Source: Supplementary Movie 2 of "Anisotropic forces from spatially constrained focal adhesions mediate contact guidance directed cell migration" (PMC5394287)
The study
The authors plate human breast and pancreatic carcinoma cells on collagen-coated substrates that are either flat or patterned with parallel submicrometre ridges and grooves, a model of aligned collagen fibres, and study how cells respond to the alignment (contact guidance).

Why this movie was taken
It follows focal adhesions live in one cell lying across the border between the two kinds of surface. The cell is a human MDA-MB-468 breast carcinoma cell (triple negative) expressing GFP-paxillin, which marks focal adhesions; no drug treatment is mentioned. Single greyscale panel: the striped upper part is the ridge/groove region, with lines running vertically, and the plain lower part is the flat region. Most experiments in the paper used ridges and grooves 800 nm wide; the caption does not give the width here. 17 frames, printed clock 0 to 95 min, so about 6 min apart on average (the exact interval is not stated for this movie). Scale bar 20 µm.

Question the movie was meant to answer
What do the size, shape, orientation and position of focal adhesions look like on the flat and patterned sides, and do they change over time?

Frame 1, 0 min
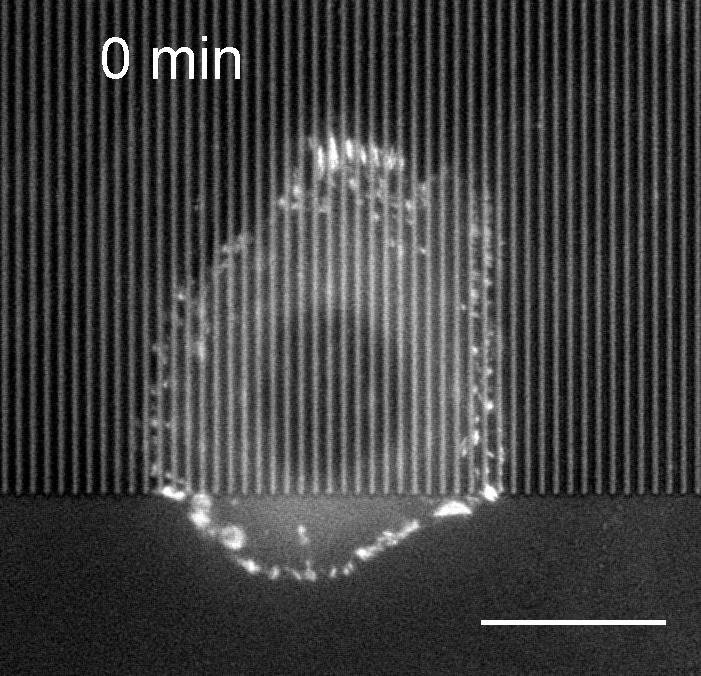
This single breast carcinoma cell grips collagen through integrins. Inside the cell, integrin clusters recruit paxillin, talin, vinculin and other proteins into focal adhesions that couple the substrate to contractile actin. Known from other work, adhesions start as small nascent complexes under a protruding edge and either disassemble within minutes or elongate along the direction of actomyosin pull. A ridge can confine that growth, so one cell lying across the border lets the two geometries be compared under the same signalling state. The stripe spacing, about 1.5 µm against the scale bar, fits 800 nm ridges and grooves.

At the start the cell has adhesions almost only at its periphery, with diffuse cytosolic paxillin inside and a dim central zone, probably under the nucleus. At the end farthest from the flat region, it has built a cluster of adhesions up to about 4 µm long, parallel to the ridges, with smaller puncta behind. Along its ridge-parallel flanks it holds mostly small dots, lined up in rows. On the flat side, short adhesions and larger patches follow the curved margin, some lying along the edge, with a bright crescent near the border. The rounded, ring-like bodies there may be ruffles or blebs, or adhesions blurred by focus. One frame cannot show turnover or whether either end is advancing.

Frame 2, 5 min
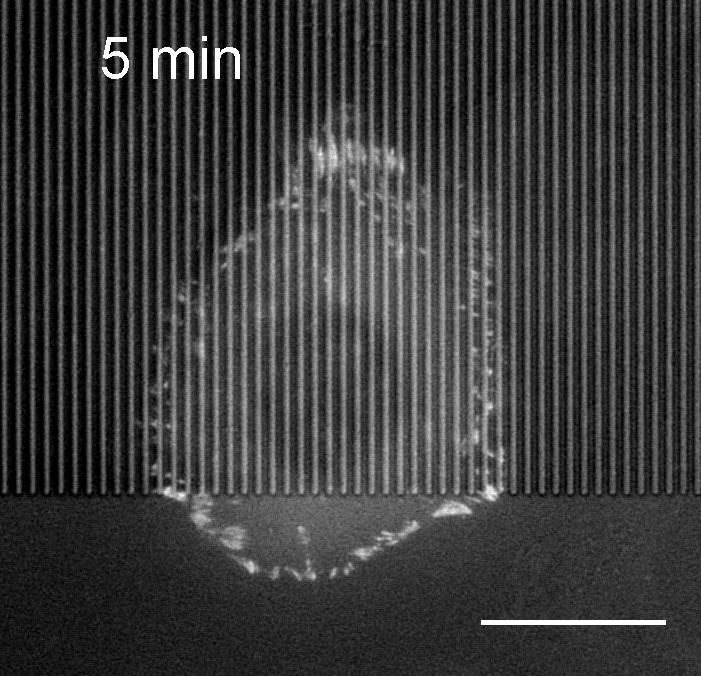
The cell keeps its grip almost unchanged over these five minutes. On the flat side the margin has not moved, and the border crescent and the short adhesions around the curve remain in place, so integrin attachments there outlast this interval rather than turning over completely. The ridge lines are sharper now, so focus has shifted and the dimmer paxillin signal should not be read as adhesion disassembly.

With that sharper view, the rounded bodies near the border resolve into patches of short parallel streaks, so they were more likely clustered adhesions seen out of focus than ruffles or blebs.

On the ridges, the end cluster stays parallel to the lines, and the flanks still hold rows of small adhesions. Faint paxillin signal now reaches about 3 µm ahead of the end cluster, possibly a thin protrusion starting new adhesions along the ridges, though better focus could also have revealed it.

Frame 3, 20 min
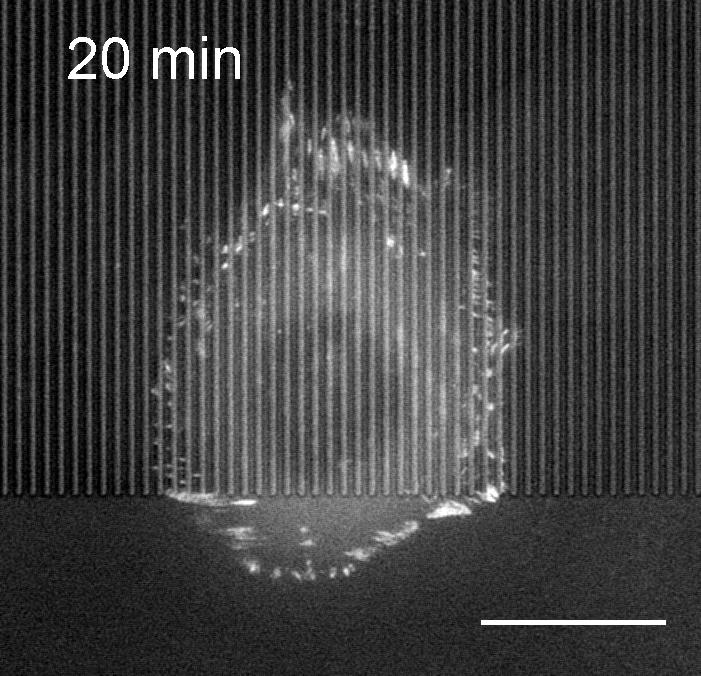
The cell is now remodelling its adhesions on both surfaces while its outline stays largely in place. At the ridge end it has pushed a thin, paxillin-positive protrusion about 8 µm along the lines, beside the older cluster. That cluster persists as separate ridge-parallel streaks, probably because adhesions pulled along a ridge have uninterrupted surface on which to lengthen.

Along the flanks, many of the "dots" now resolve as short bars lying across the ridges, about one ridge wide. Inward actomyosin tension probably orients them crosswise, while the ridge edges cap their growth. One flank still manages a small sideways protrusion with oblique adhesions, so crossing ridges is possible.

On the flat side, an adhesion patch near one corner has faded, while long streaks have formed along the border, probably aligned with contractile actin running there. The opposite crescent and the flat margin hold their positions, so turnover is local rather than a general retraction.

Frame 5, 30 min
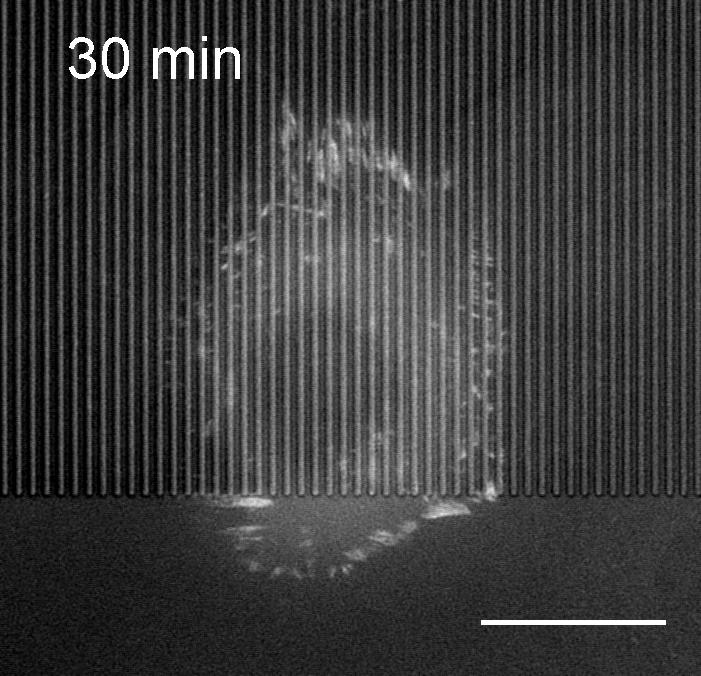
The cell is releasing one corner, where the ridged flank meets the flat surface. The short crosswise adhesions on that flank near the border thin out by 25 min and are almost gone by 30. Overall signal has dimmed, but the opposite flank still holds its rows, so this is probably real local disassembly.

Beside them on the flat side, the long border streak loses about 4 to 5 µm from its outer end while its inner end advances about 2 µm toward the cell centre. That resembles the sliding described for trailing adhesions in other cells: tension strips the outer end while paxillin and its partners assemble at the inner end. It supports inward contractile pull along the border.

The sideways protrusion on the opposite flank lasts to 25 min, then disappears, so crossing ridges was not stabilised here. The ridge-end protrusion shortens about 2 µm, then holds, while the ridge-parallel cluster and the flat margin persist.

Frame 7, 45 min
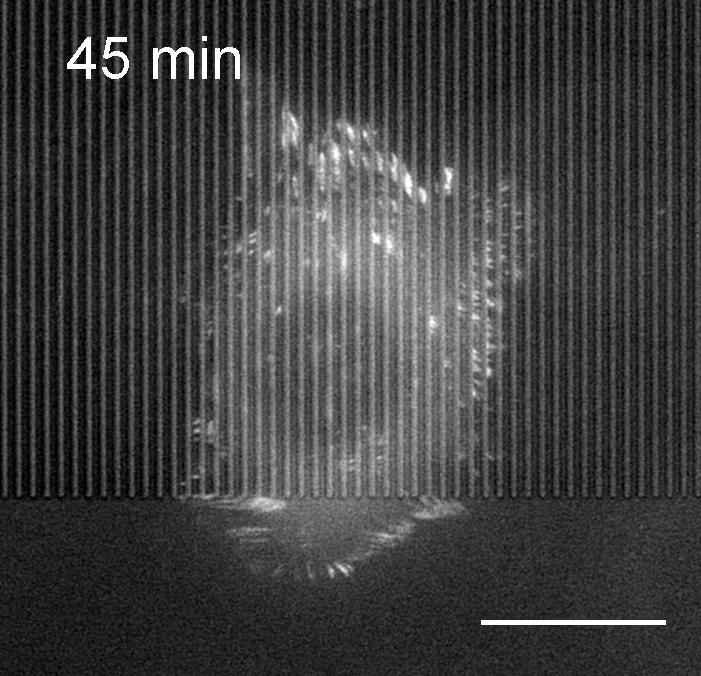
The cell is now shifting its grip on the ridges toward the end farthest from the flat region. On the flank that had kept its rows, most adhesions in the last 10 µm before the border are gone, including the bright one at the corner. Next to it on the flat side, the crescent that had held since the start frays into separate streaks centred about 2 µm farther inward, so this second corner is also losing its grip. Farther up that flank, crosswise bars are dense and new rows occupy about two more ridges, roughly 3 µm outward. Sharper focus adds contrast but cannot explain losses and gains along one flank. So the cell can cross ridges, probably by starting short adhesions on each new ridge, though whether this lasts is open.

At the ridge end, a faint spot has become a bright ridge-parallel adhesion, consistent with maturation under tension, and a thin process about 12 µm long appears along one ridge.

The first corner to release has short crosswise adhesions again, and its border streak reaches outward. Its one or two outermost rows have not come back, so that flank has withdrawn by about 2 to 3 µm and grips on inner ridges. The flat tip holds, with short streaks pointing inward, as centripetal pull would orient them.

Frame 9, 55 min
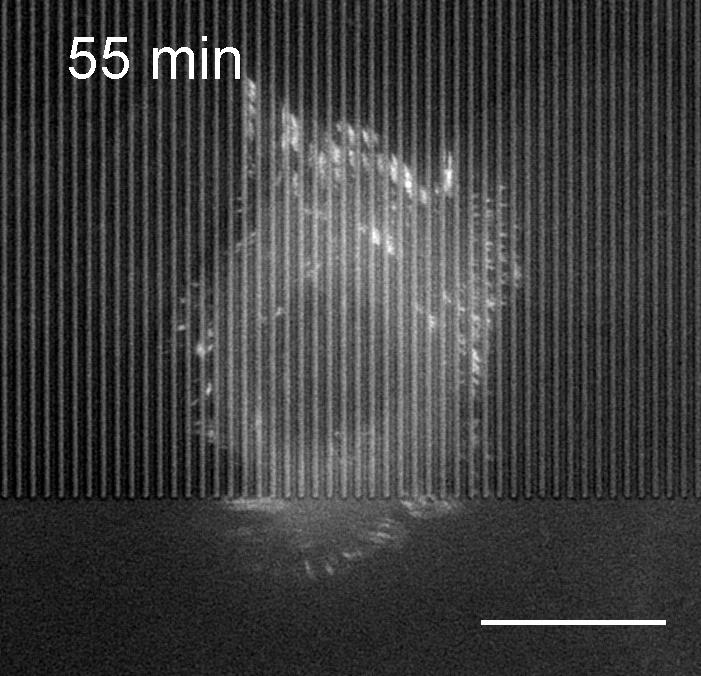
The cell is now anchoring its protrusion along a ridge while letting go of both corners where it meets the flat surface. The thin process seen at 45 min carries distinct paxillin-rich, ridge-parallel adhesions near its tip by 50 min and keeps them, so it has gained a foothold. At the other side of this end, one adhesion lengthens along its ridge from about 3 to between 4 and 5 µm, mostly outward, suggesting new assembly there rather than sliding.

At the first corner to release, the last flank adhesions beside the border vanish and the border streak loses 4 to 5 µm from its outer end. Its inner end stays put, so this looks like outer-end disassembly without sliding. At the other corner the frayed crescent breaks up further, its remnants about 2 µm deeper under the cell.

Higher on the flank above the first corner, two ridge-parallel adhesions about 2 µm long brighten by 50 min and persist, while small spots appear one or two ridges outside them. Flank adhesions are therefore not always crosswise. The opposite flank loses most of its outermost row but keeps the next. Flat-side adhesions look fainter, partly because focus is softer there.

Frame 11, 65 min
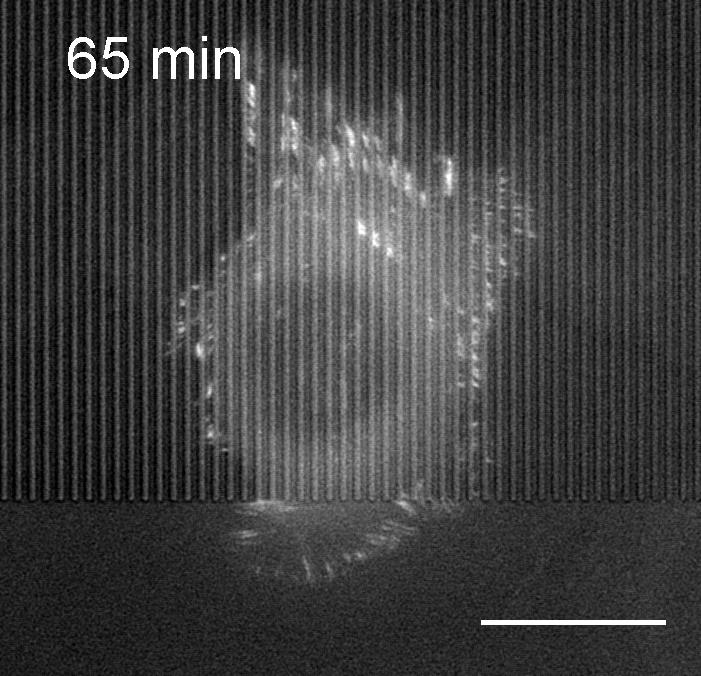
The cell is now probing along the ridges from the end farthest from the flat region. By 65 min, several faint, paxillin-positive processes reach roughly 3 to 5 µm beyond the established adhesions, each following a ridge line. Probably actin-driven protrusions are starting new adhesions there; the older cluster and the foothold made at 50 min stay put as anchors. Behind them, an inner row of short adhesions gains a bright member on the neighbouring ridge.

On the flank that had widened, short crosswise bars now occupy about one ridge farther out, so the cell regains ground there through small adhesions. The opposite flank adds adhesions along its slanted upper edge and keeps its two ridge-parallel ones, while its border corner remains released.

On the flat side, short streaks fan around a stationary margin, mostly pointing inward, consistent with centripetal actomyosin pull. Many are clearer than at 55 min because focus is sharper. Where the frayed crescent was breaking up, the cell now holds one compact, bright streak slanting in from the border, about 2 µm deeper still. It has rebuilt its grip there farther inward, by sliding or by new assembly; images this far apart cannot separate the two.

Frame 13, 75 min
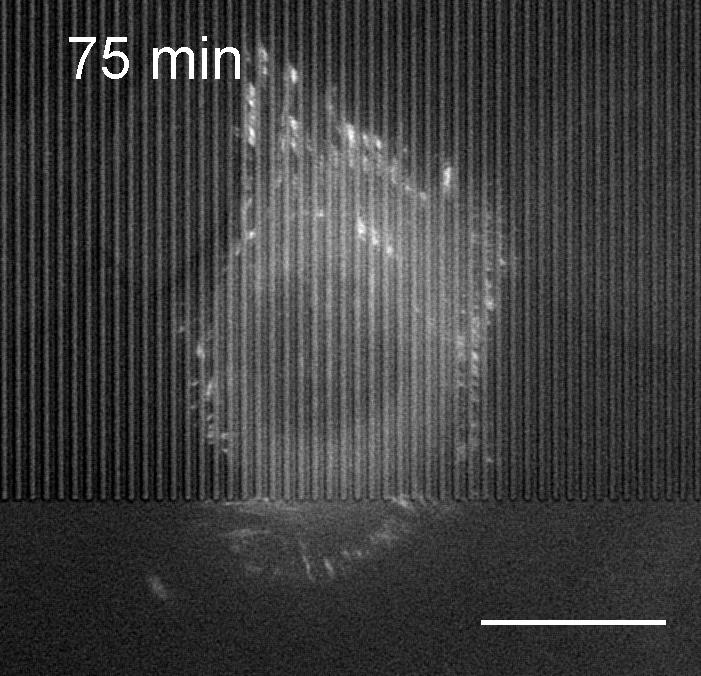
The cell is converting some of its probes along the ridges into anchors while withdrawing ground gained across them. One faint process seen at 65 min carries a bright, ridge-parallel paxillin spot near its tip by 70 min, and a second gains a dimmer one that is clearer at 75, roughly 3 to 5 µm ahead of the older adhesions. Their tips barely advance, so this is mainly adhesion assembly, probably reinforced by actomyosin pull. Another process disappears without leaving an anchor, so alignment alone does not guarantee stabilisation.

On the widened flank, short crosswise adhesions on the outermost ridges last through 70 min, then are largely gone by 75, a loss of about two ridges. Rows just inside persist, arguing against focus alone. The opposite flank sheds most of its slanted-edge adhesions, yet the two ridge-parallel ones behind them stay bright. That contrast resembles fibrosarcoma cells on aligned fibres, where adhesion lifetime depends on fibre orientation (PMC5662575).

Even ridge-parallel adhesions turn over: the isolated long one shortens from about 4 to 3 µm. The flat margin holds, though softer focus obscures its streaks.

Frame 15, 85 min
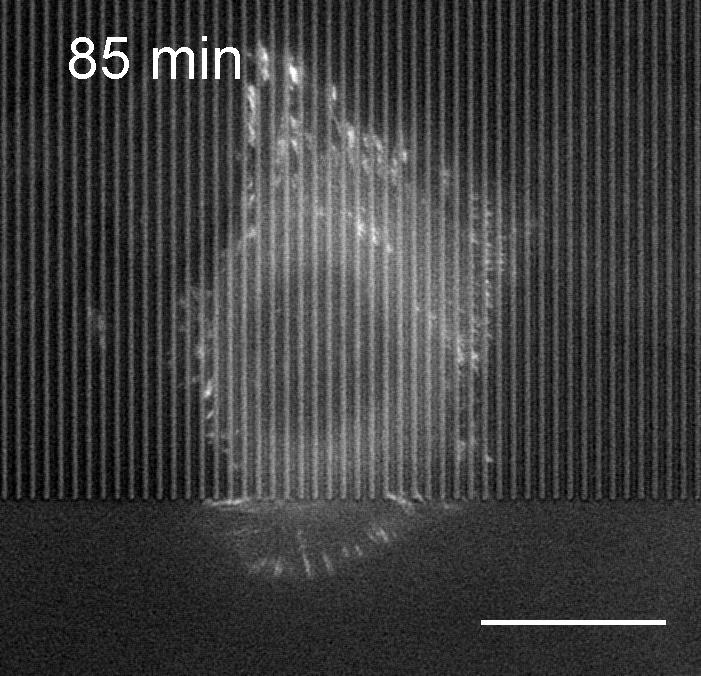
The cell is reinforcing some anchors along the ridges while dissolving another. The two footholds gained by 75 min brighten by 85, each now about 3 µm long, as if paxillin is being added under load. A third process, only a faint paxillin trace at 75 min, shows a brighter ridge-parallel spot at 85, roughly 4 µm ahead of the nearby cluster; one frame cannot say whether it will hold. Meanwhile the isolated long adhesion, already shortening, is reduced to a faint remnant by 80 min and does not recover. Its neighbours stay bright, so this is local disassembly, and alignment with a ridge evidently does not by itself preserve an adhesion.

Across the ridges, the flank above the first-released corner gains spots about two ridges outward at 80 min, but they are dim and diffuse by 85, another weakly held sideways gain, though focus may contribute. The ridge-parallel adhesions behind them remain. The opposite flank shows fine crosswise bars again.

At that first corner, the border streak re-forms about 2 µm farther outward while its inner 3 µm or so fades, so the anchor is being replaced rather than simply extended. Around the stationary flat margin, more short streaks point inward, probably reinforced by centripetal actomyosin tension.

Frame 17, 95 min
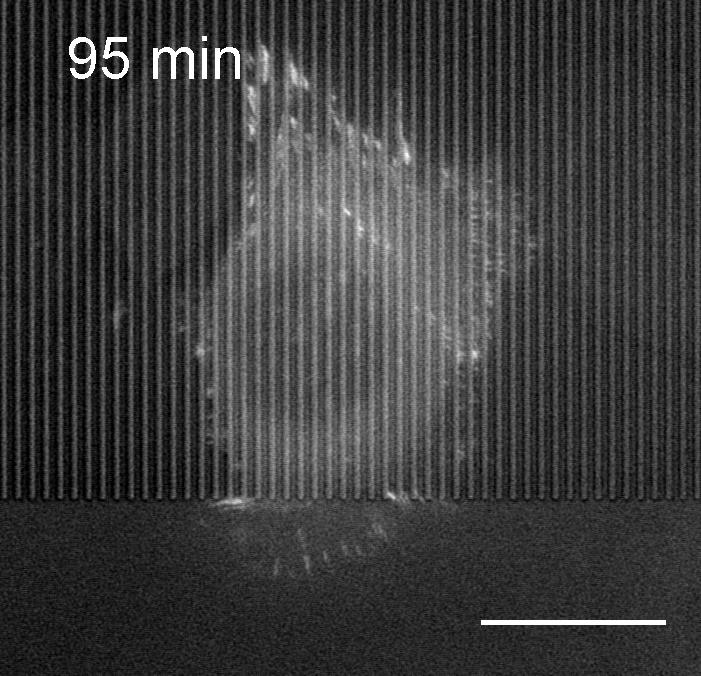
The cell is reaching sideways again, on the flank that widened earlier. By 90 min it has put small spots and short crosswise bars about two ridges farther out, and they remain at 95, probably new adhesions under a spreading edge. Lower on that flank, the border-corner spots fade. On the opposite flank one of the two long-lasting ridge-parallel adhesions dims to about half, while the other holds, so attachment is again exchanged locally.

At the ridge end, a thin process about 6 µm long appears by 90 min on the ridge where an earlier one vanished at 70, so the cell probes the same track repeatedly. By 95 its tip has drawn back slightly, and the adhesion at its base is brighter and longer, perhaps loaded by actomyosin pull. The third foothold, bright only at 85, has dimmed to a small spot while its two neighbours persist, so a brief paxillin spot is not yet an anchor. The inner oblique row gains a member one ridge farther toward the side that has advanced.

On the flat side, some inward-pointing streaks fade without margin retraction. Over 95 min, adhesions turned over on both surfaces: mostly ridge-parallel at the far end, short and crosswise along the flanks with a few lasting ridge-parallel ones, and fanned around the flat edge.

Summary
This breast carcinoma cell couples actin to collagen through paxillin-containing adhesions. Contractile pull probably lengthens them, and the surface beneath limits the directions in which they can grow. At 0 min the cell gripped mainly at its rim. By 20 min it had ridge-parallel adhesions and a thin protrusion at the far end, and short crosswise bars along its flanks. From 45 to 75 min thin processes followed the ridges, and some gained paxillin-rich footholds that persisted. By 95 min one side of that end lay about 10 µm beyond its starting position. Sideways gains were more often lost (30, 75 min), although one flank had spread again at 90–95 min. Both border corners moved inward, narrowing the cell there from roughly 37 to 26 µm; at one, a bright crescent broke up from 45 min and was replaced by a streak farther inward. The flat tip hardly moved, yet adhesion signal on the flat side fell about five- to sixfold relative to the ridge end, mostly by 50 min. Comparison within each frame argues against bleaching alone, though uneven focus may contribute. The cell therefore redistributed its attachments toward the ridges by local exchange, without leaving the flat surface. Traction, actin and integrin activity were not imaged, and cells can align with fibres without myosin II activity (PMC5662575), so the force explanation is inferred.

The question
The movie answers this partly. On ridges, end adhesions are ridge-parallel and mostly up to about 4 to 5 µm long (0, 55, 75 min). Flank adhesions are mainly dots or crosswise bars about one ridge wide (20, 55 min), but one flank also holds two ridge-parallel adhesions about 2 µm long, from 50 to 95 min, while spots outside them come and go. On the flat side, patches and streaks follow the curved margin at 0–20 min; later, short streaks fan inward around the tip (75, 95 min), with longer ones along the border. Most adhesions on both sides are peripheral. They do change: they form, lengthen, shorten and disappear on both surfaces. Differences in size and lifetime remain uncertain, because this is one cell, focus drifts, signal fades and the crosswise bars are near the resolution limit.

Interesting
1. Long streaks run along the border and shorten or re-form as a corner releases (20–95 min). The step may organise a contractile actin bundle there. The streaks are clear; the bundle is a guess. Image actin and myosin together, then cut along the border with a laser and look for recoil.

2. An oblique row of bright adhesions lies well behind the ridge end, one spot per ridge. New bright members appear one ridge at a time, always toward the side of the end that advances (45, 65, 95 min). It could mark a transverse actin arc or an older cell edge. I am confident of the row and its direction, not its origin. Track actin and membrane together at shorter intervals.

3. The flat tip stays put while both border corners withdraw, flat-side adhesions weaken and the ridge end advances. Curved-edge adhesions may resist retraction, or the ridges may outcompete the flat side for protrusive machinery. The asymmetry is clear in this cell, its cause unknown. Measure traction in many border cells, with and without myosin inhibition, and vary how much of each cell starts on each surface.

